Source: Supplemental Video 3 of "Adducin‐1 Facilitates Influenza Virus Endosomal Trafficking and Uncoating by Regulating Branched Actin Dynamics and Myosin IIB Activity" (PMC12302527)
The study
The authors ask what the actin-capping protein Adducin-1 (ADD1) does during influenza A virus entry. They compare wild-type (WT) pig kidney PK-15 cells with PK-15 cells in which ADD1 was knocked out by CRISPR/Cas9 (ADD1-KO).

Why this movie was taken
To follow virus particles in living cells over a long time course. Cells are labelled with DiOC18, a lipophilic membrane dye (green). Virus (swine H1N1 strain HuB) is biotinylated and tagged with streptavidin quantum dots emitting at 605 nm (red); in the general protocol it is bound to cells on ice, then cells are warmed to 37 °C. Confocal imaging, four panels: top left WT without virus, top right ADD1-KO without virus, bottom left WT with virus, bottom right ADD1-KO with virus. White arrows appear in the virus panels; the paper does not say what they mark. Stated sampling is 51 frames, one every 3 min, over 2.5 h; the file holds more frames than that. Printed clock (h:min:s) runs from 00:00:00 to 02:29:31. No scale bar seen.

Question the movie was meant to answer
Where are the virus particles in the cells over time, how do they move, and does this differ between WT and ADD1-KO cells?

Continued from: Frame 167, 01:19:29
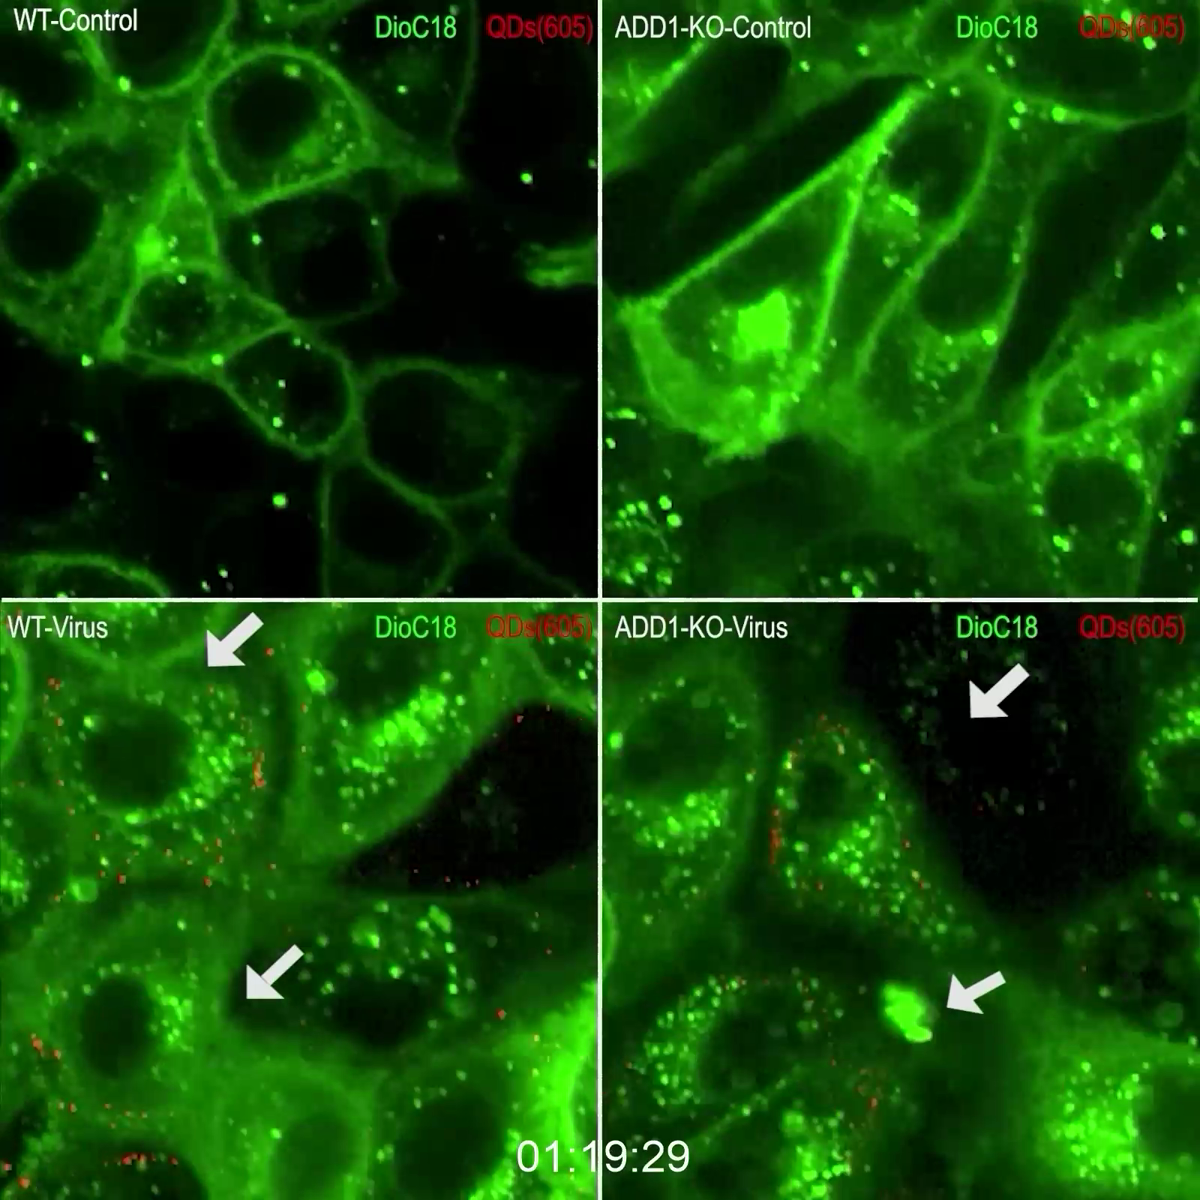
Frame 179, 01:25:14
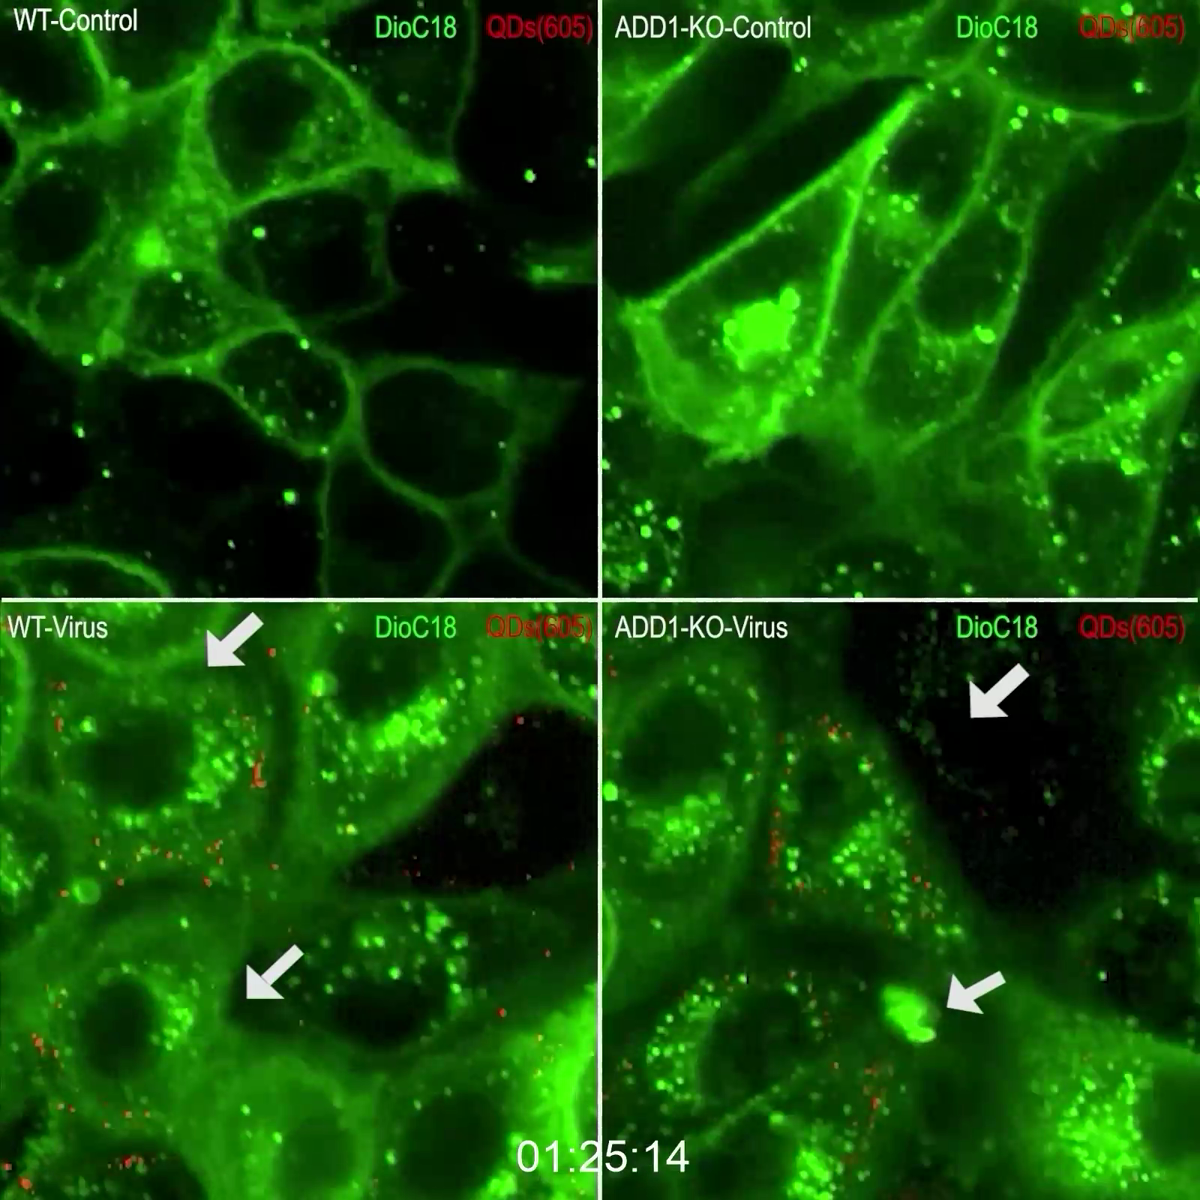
Virions stay held at the cell periphery in both genotypes while host vesicles around them rearrange, which supports slow or stalled movement away from the cortex. In the WT central cell, the QD streak persists outside the DiOC18 vesicles and bends into a small hook, with no step toward the nucleus. The QD arc along the lower cell edge thins, through dispersal or loss from the section, so it was less stable than the streak.

In the virus-rich knockout cell, the peripheral streak also persists, although the vesicles gather from a loose spread into a patch on one side of the nucleus. The streak's virions therefore probably do not share those vesicles' transport.

The uninfected knockout cell's membrane body gains rounded knobs by about 83 min, perhaps vesicles docking or budding, again without virus. In uninfected WT, fine vesicles appear across a small cell's formerly dark interior in one step near 82 min, more likely a section passing above or below its nucleus than a burst of endocytosis.

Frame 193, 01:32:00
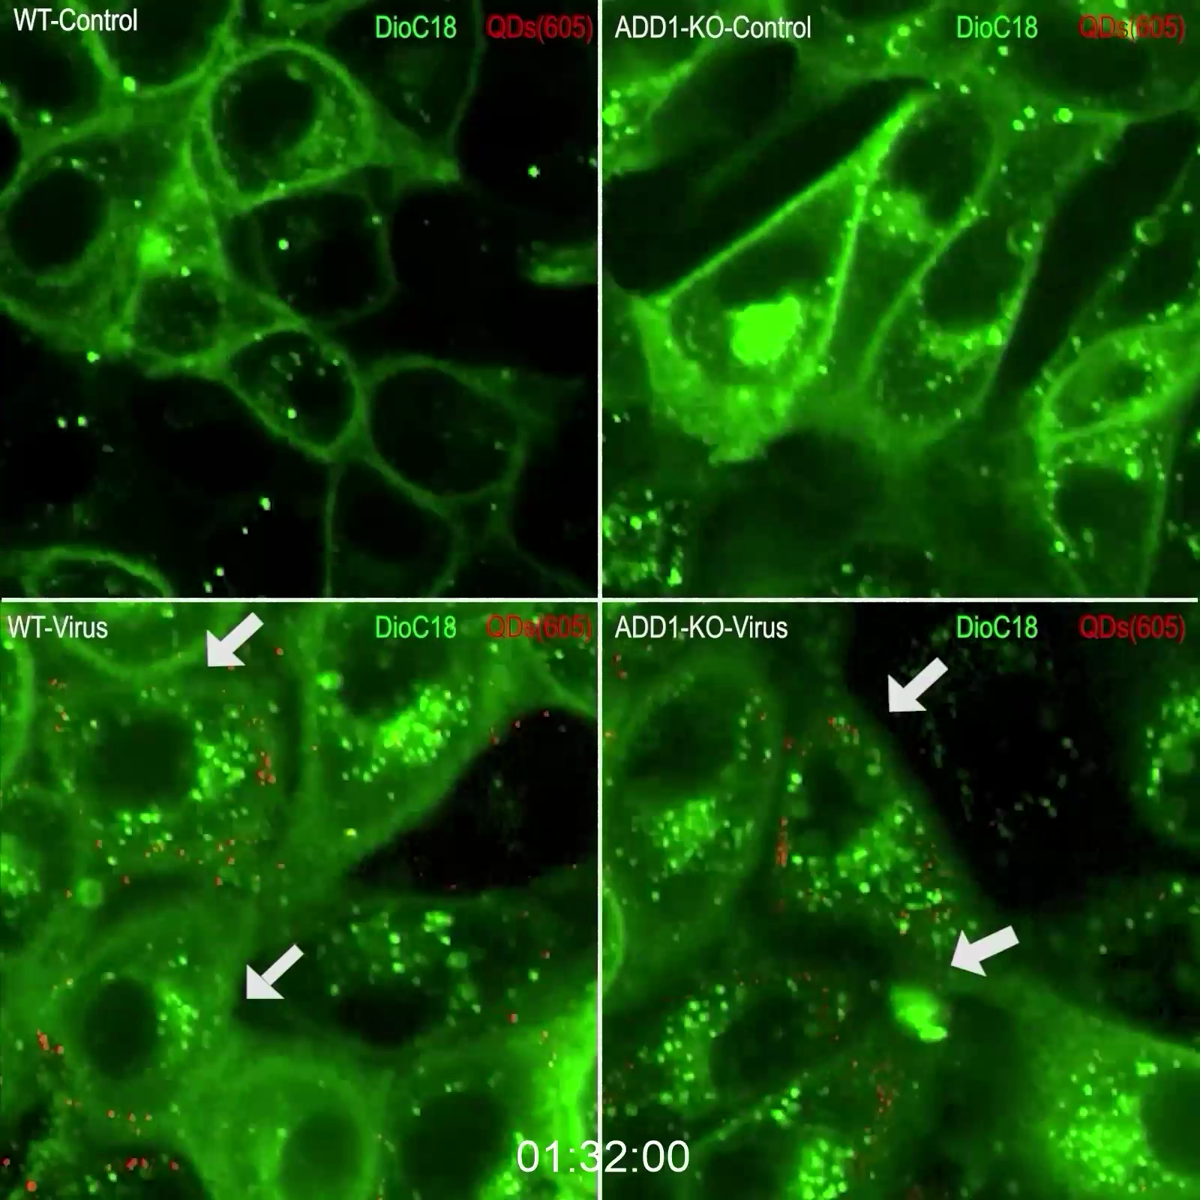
Virions remain held at the cell periphery in both genotypes, but the WT group loosens locally without moving inward. The central cell's QD streak persists to about 91 min, then breaks into a short cluster of separate puncta by 92 min, still outside the DiOC18 vesicles. Tethered virions or small endosomes shifting apart could do this, as could a slightly different section; either way, the streak was probably a row of particles rather than one elongated compartment.

In the virus-rich knockout cell, the streak keeps its place along the outer side. QD puncta toward the lower edge become clearer by 92 min, lying among and beside vesicles. Because counts there have risen and fallen before, this is not clear evidence of transport.

The uninfected knockout cell's membrane body loses its knobs and rounds up by 92 min. The knobs may have fused into it, detached or left the section, so they do not establish budding.

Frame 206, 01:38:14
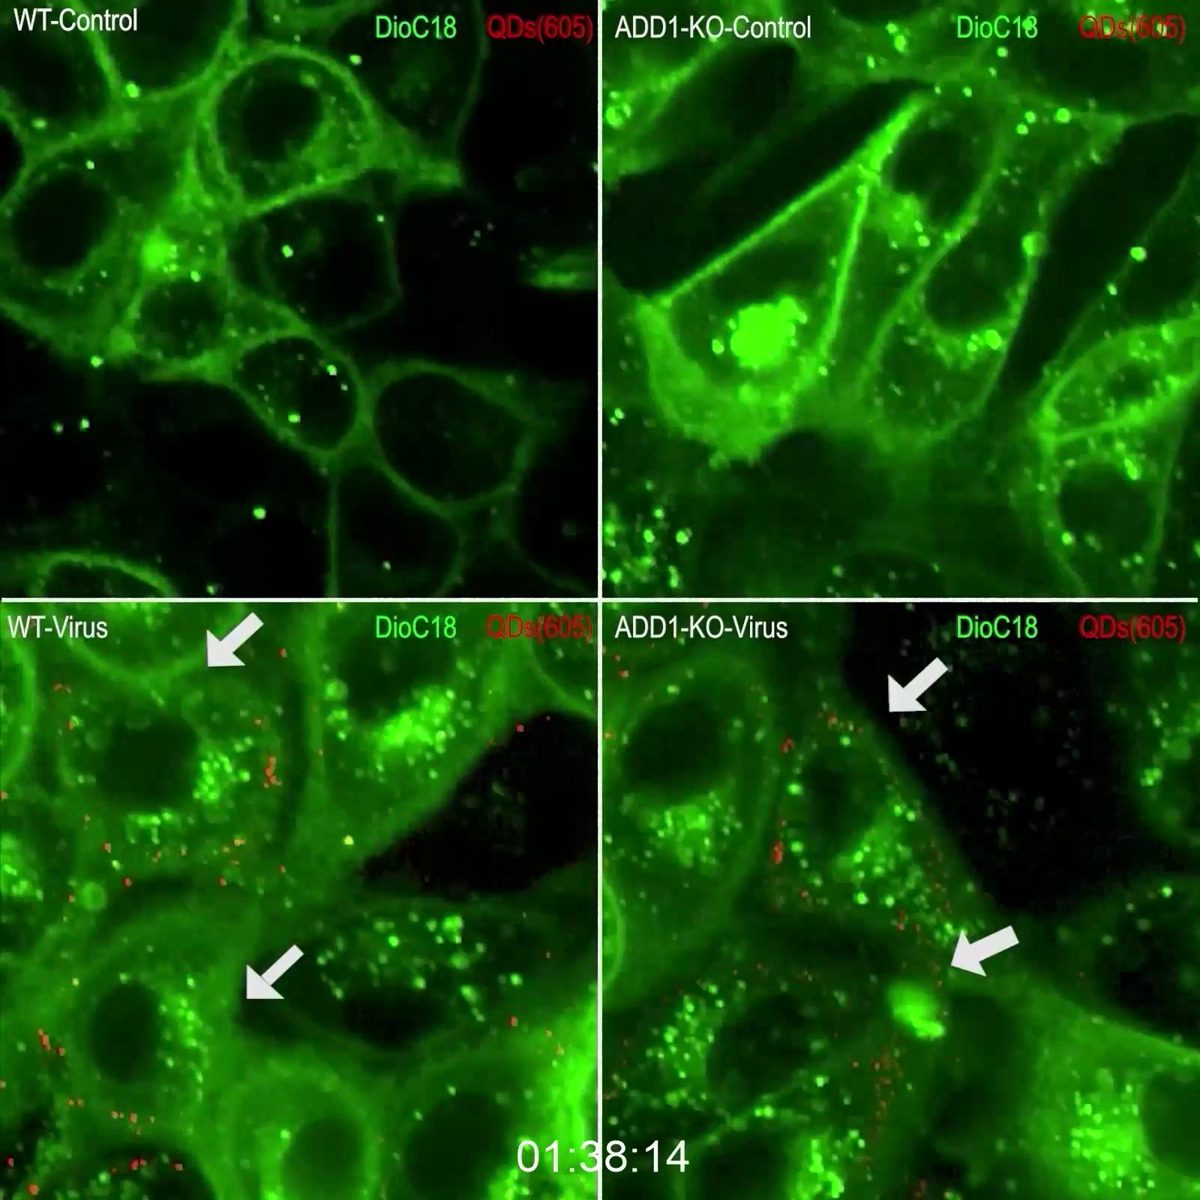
Virions still sit at the cell periphery in both genotypes, and host vesicles gather near the nucleus without carrying them inward. In the WT central cell, the separate puncta line up once more as a short QD streak in much the same place beside the cleft. The DiOC18 vesicles, spread most of the way round the nucleus early on, are now massed on its streak-facing side, probably as endosomes collect near the microtubule-organising centre. The QD streak stays outside that mass and somewhat farther from the nucleus than the clump was at 25 min. The loosening at 92 min was therefore not the start of dispersal; a tethered row of particles shifting slightly, or moving through the section, fits better.

In the virus-rich knockout cell, the outer streak shortens and one spot stands apart further up the same side. From about 96 min, more QD puncta follow the opposite margin beside the dark gap, while the vesicles draw into a tighter patch near the nucleus. Virions may be lingering in the cortex there, but a focus change could reveal them too, so this is not evidence of outward transport.

The uninfected knockout cell's membrane body has small satellites on one side by about 96 min, fewer by 98 min. Such knobs thus come and go without virus, through docking, budding or rotation.

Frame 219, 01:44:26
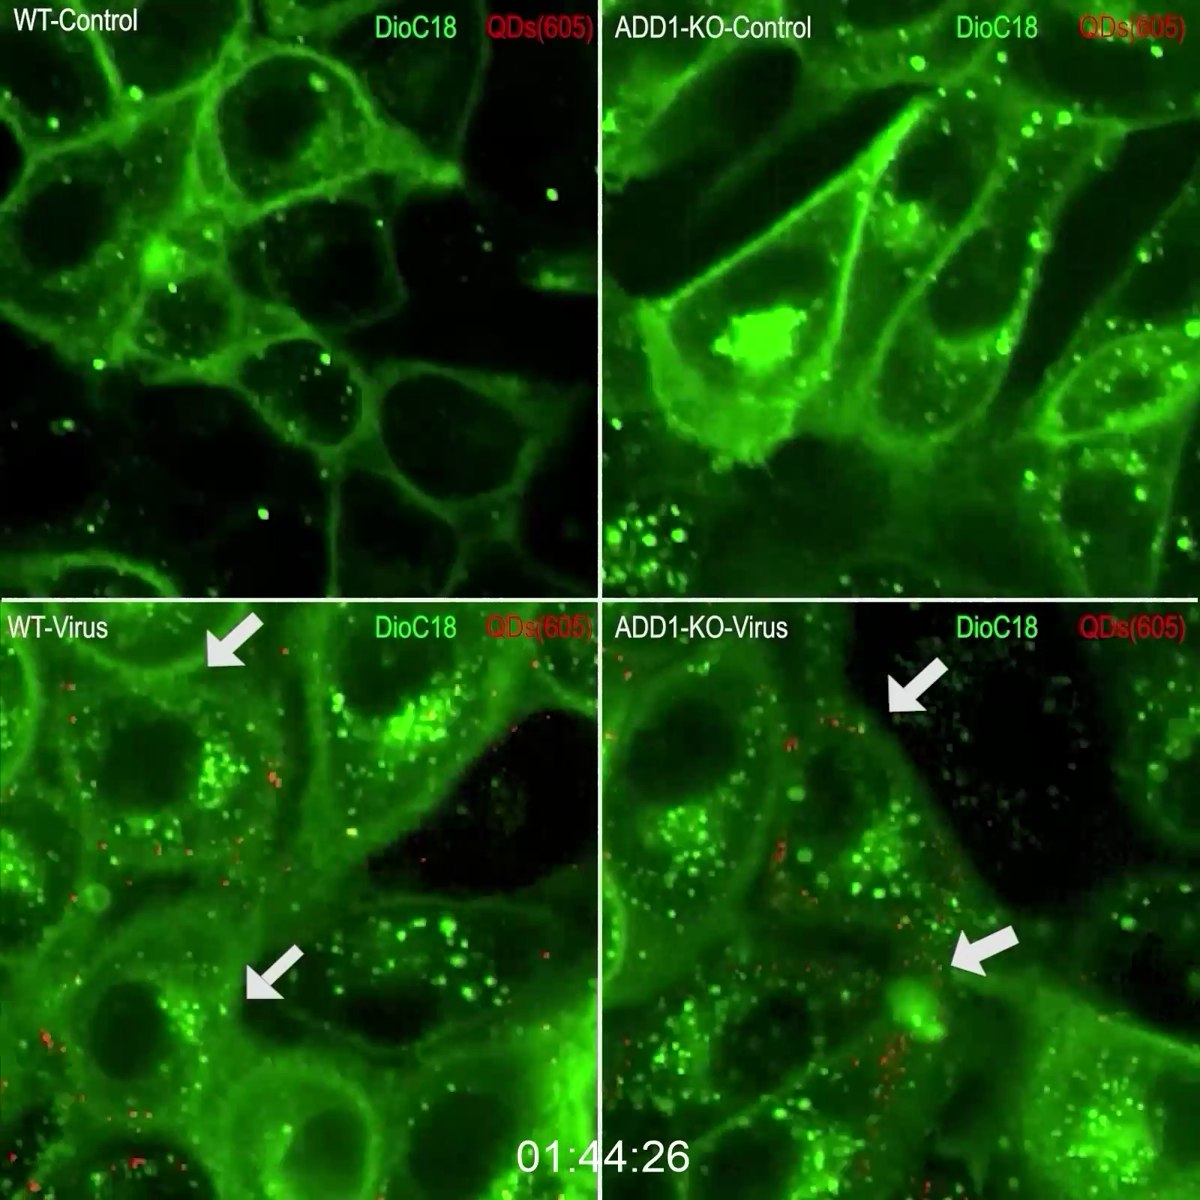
Virions stay at the periphery in both genotypes, again with no step toward the nucleus. The WT central cell's QD row shortens to a pair of adjoining spots by 104 min, still outside the DiOC18 vesicles, so some particles have separated or left the section while the rest hold their place. Resolved QD spots across the WT field also fall, from about 31 to 24. The spot of overlapping QD and DiOC18 signal keeps its place at the gap-side cell's edge at 98 and 104 min, so its dimming at 73 min was temporary and that virion was probably retained in or on labelled membrane.

In the virus-rich knockout cell, the outer streak persists, but puncta along the margin beside the dark gap thin out as the vesicle patch loosens. Their appearance at 96 min therefore did not begin a lasting cortical build-up. A bright DiOC18 mass beside a neighbouring cell, present since the start, blurs at 104 min, so the knockout section shifted in this step too.

The uninfected knockout cell's membrane body becomes elongated and angular from about 101 min, with fewer satellites, while a neighbour's perinuclear vesicles dwindle. Remodelling, vesicle dispersal or a focus shift could explain these changes, all without virus.

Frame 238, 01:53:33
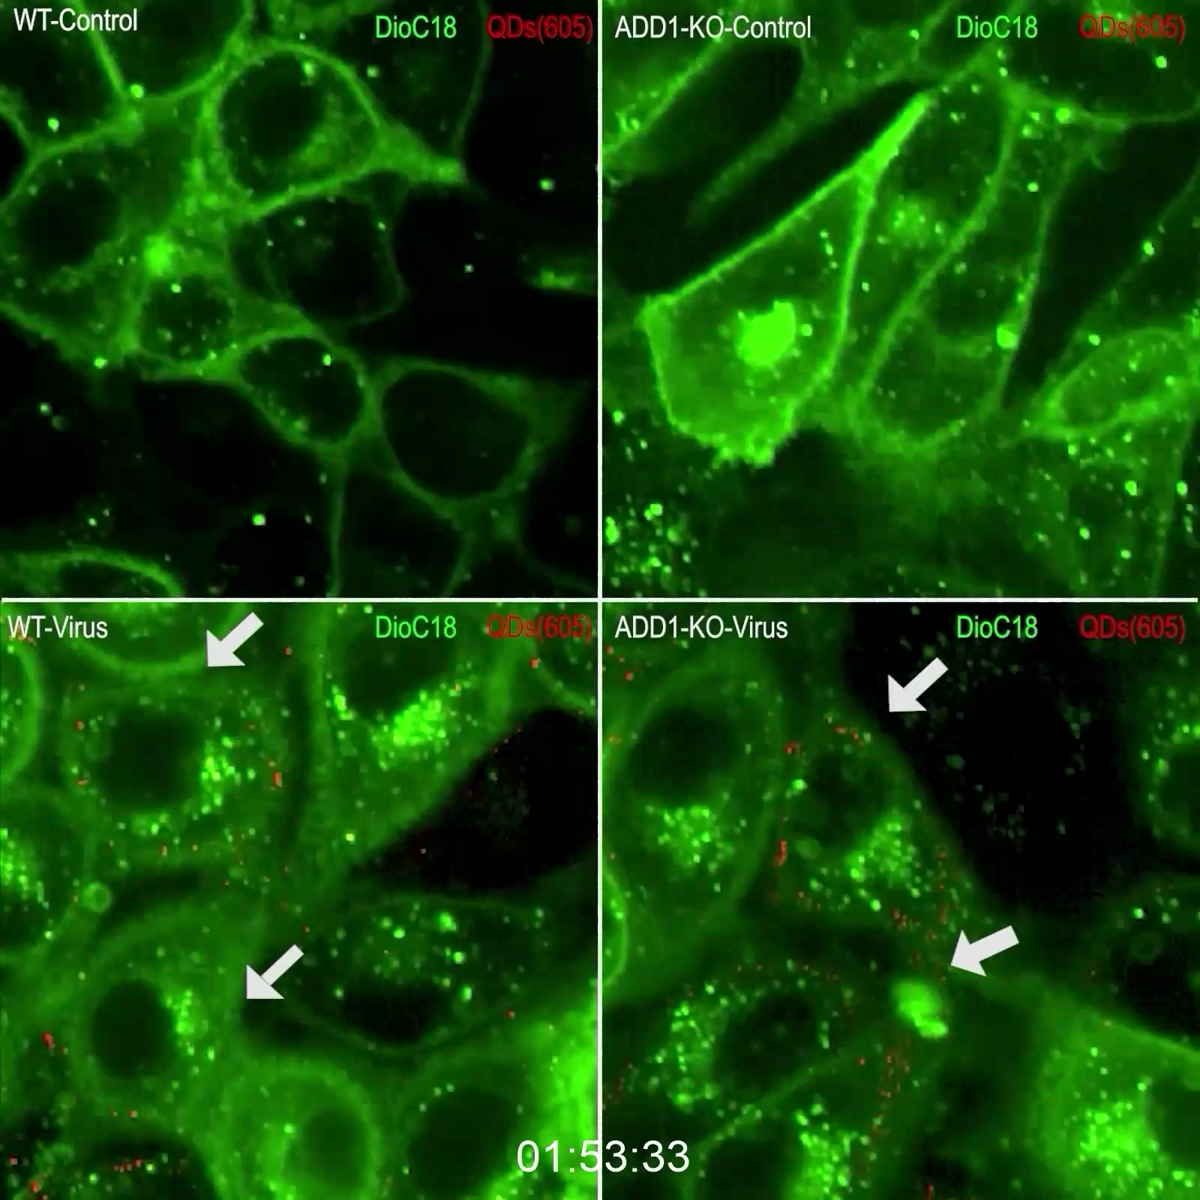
Virions remain parked at the cell periphery in both genotypes nearly two hours in, still without net delivery to the nucleus. In the WT central cell, the QD pair narrows to a small upright spot outside the DiOC18 vesicles. In the virus-rich knockout cell, the outer streak and the puncta nearer the dark gap keep their places while the vesicles draw into a tighter patch, so the two populations still move independently. The bright DiOC18 mass beside a neighbouring knockout cell regains the lobed outline it had before it blurred at 104 min, so it came back into focus rather than changing form. QD puncta line the cell margin next to it without clearly joining it.

The uninfected knockout cell's membrane body loses its angular form and rounds up by about 109 min, so that elongation was temporary. Its lower edge becomes jagged in the same step. Ruffling driven by uncapped actin could do this, but a neighbour's dark nuclear area fades and fine vesicles appear across several cells by 112 min, so a section shift probably contributes.

